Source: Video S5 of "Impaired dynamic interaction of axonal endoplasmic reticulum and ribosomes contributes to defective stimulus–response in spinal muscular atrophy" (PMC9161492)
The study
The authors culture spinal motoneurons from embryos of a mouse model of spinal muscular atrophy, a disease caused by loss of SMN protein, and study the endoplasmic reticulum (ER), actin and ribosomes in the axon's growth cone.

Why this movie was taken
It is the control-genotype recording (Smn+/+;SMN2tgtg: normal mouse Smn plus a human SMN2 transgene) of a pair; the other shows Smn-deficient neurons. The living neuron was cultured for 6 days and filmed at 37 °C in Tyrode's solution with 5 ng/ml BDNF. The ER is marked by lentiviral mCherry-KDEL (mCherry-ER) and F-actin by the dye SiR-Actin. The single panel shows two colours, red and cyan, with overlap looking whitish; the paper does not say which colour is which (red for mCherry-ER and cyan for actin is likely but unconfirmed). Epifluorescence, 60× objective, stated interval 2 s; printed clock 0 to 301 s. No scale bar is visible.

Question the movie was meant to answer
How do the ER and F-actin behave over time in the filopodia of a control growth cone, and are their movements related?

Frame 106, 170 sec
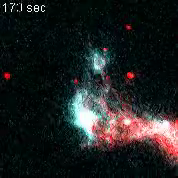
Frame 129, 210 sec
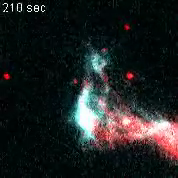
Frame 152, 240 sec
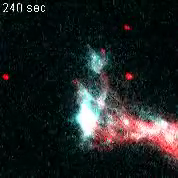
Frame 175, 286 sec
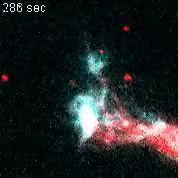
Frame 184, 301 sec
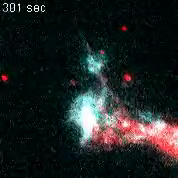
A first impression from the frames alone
An ER-rich cap appears at the arm's end, outlasts withdrawal of the dense actin rod behind it, then lengthens and disappears. Seen: from about 197 s the arm's end has a higher ER-marker share than the much denser F-actin behind it. The dense rod shortens by about 225 s while the cap stays. A mixed-signal point then reaches the outlying spot by about 240 s and has largely gone by 266 to 271 s. A fixed spill of actin dye cannot make the dimmer actin end richer in ER marker. Inference: a short ER tubule or vesicle was delivered along the bundle and then held by a link that survived loss of most of the actin, such as a tip adhesion, a residual thin bundle or a stray microtubule. This would be actin-assisted entry followed by partly independent retention. Actin saturation in the root hides any connecting tubule. The colour assignment is likely but unconfirmed.

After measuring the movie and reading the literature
ER briefly leads actin at a growth-cone tip
For about 25 seconds the tip of one growth-cone arm held more ER signal than actin of equal brightness elsewhere, but this ER drew back while the dense actin stayed, so the claim that ER outlasts actin is not supported.

What cannot be settled comes first. This is one event in one control growth cone, in a compressed display movie without raw channels, a volume marker or a microtubule marker. Fig. S2, the source figure for the experiment, could not be displayed.

The first reader proposed that an ER-rich cap reached the end of an actin arm, stayed after the dense actin withdrew, then lengthened and vanished. After correcting drift, the cap is real. Red excess at the tip exceeds three standard deviations of baseline in frames 121 to 136, about 197-222 s. At equal cyan brightness the cap is redder (107-136) than the actin fan, outlying patch and flank (46-74), and modestly redder than the ER-bearing neck (86-93). A separate edge-lead test finds it at three thresholds. Channel offset, capture lag and speck glow do not remove it.

The order of events does not fit the proposal. Between frames 126 and 141 the red tip falls back 5-6 pixels while the dense cyan tip moves about one; summed cyan is level and the arm slightly wider. Against this, a fixed box on the rod loses 11% of its cyan as the cap fades, probably because the arm moves, and the whitish rod looks shorter because its red part retreats. The later 'lengthening' is better read as a second spur a few pixels to the left, though one threshold partly merges the two. In that spur both colours rise and collapse together, and some of its redness is a substrate speck.

I therefore read it as ER-bearing membrane that briefly extended past dense actin and fell back. That red equals ER is inferred, and a swollen tip or contact with a faint pre-existing strand remains possible. No link, microtubule or adhesion was seen or tested.

A red lead is not special to this arm: the same test finds several others in the cell, mostly near the neck, and small, threshold-dependent ones in the Smn-deficient movie. The ER-only control movie shows ER-filled protrusions extending and retracting.

The source paper already reports actin-dependent ER movement and ER/actin co-movement in filopodia, with ER-filled filopodia in Figs 1 and 2. What remains is a single 25-second lead of ER over dense actin at one tip. Interest is low.

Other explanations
(1) ER tubule or vesicle delivered along the bundle and retained by a link after actin loss: about 7%. For: real tip excess, and the whitish rod looks shorter because red drops there. Against: dense cyan stays while red withdraws; second spur loses both colours together. The link, microtubule and lumen continuity cannot be tested here. (2) Thickness or swelling of the tip with lumenal mCherry: about 15%; no volume channel exists to test it. (3) Channel offset, capture delay, speck glow or saturation: about 5% for the first cap (tests in checks do not remove it); speck light does add to the second event. (4) The arm meeting a pre-existing thin strand running to the outlying patch with faint red: about 8% as sole cause; the strand is visible from frame 117-120 and a red-lead site lay near it at frames 92-105.

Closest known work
Nearest opened: PMC9161492 (source). Same cells and markers, ER/actin co-movement and actin-dependent ER entry into filopodia. Left as new: only that ER led dense actin at one tip for about 25 s. PMC3907062 (passages opened): YFP-STIM1 moves into growth-cone filopodia after store depletion; no paired actin record. PMC3632088 (passages opened): in migrating cancer cells ER-plasma-membrane junctions appear suddenly near leading-edge actin and adhesions, then slide and dissolve in tail withdrawal; different cell and marker. PMC11420577 (review, passages opened): ER contacts and STIM1-EB1/EB3 in growth cones; no tip cap outlasting actin in those passages. The source's ref. 25 (actin and myosin VI drive growth-cone ER movement) was not found and not opened.

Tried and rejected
Channel shift, capture lag, saturation and speck glow as cause of the first cap: not enough. Rod shortening before cap loss: not found by tip position at thresholds of 210 and 235, summed cyan or width, though a fixed rod box falls 11%. Single cap that lengthens: two tips in the kymograph, partly merged at one threshold. Uniqueness of the red lead: rejected; 7-9 lead events per threshold in the left cone region, most near the neck, and a continuous one at the right edge of the outlying patch by the neck or speck. First blob scan of Video S6 was uninformative. Fig. S2 could not be displayed.

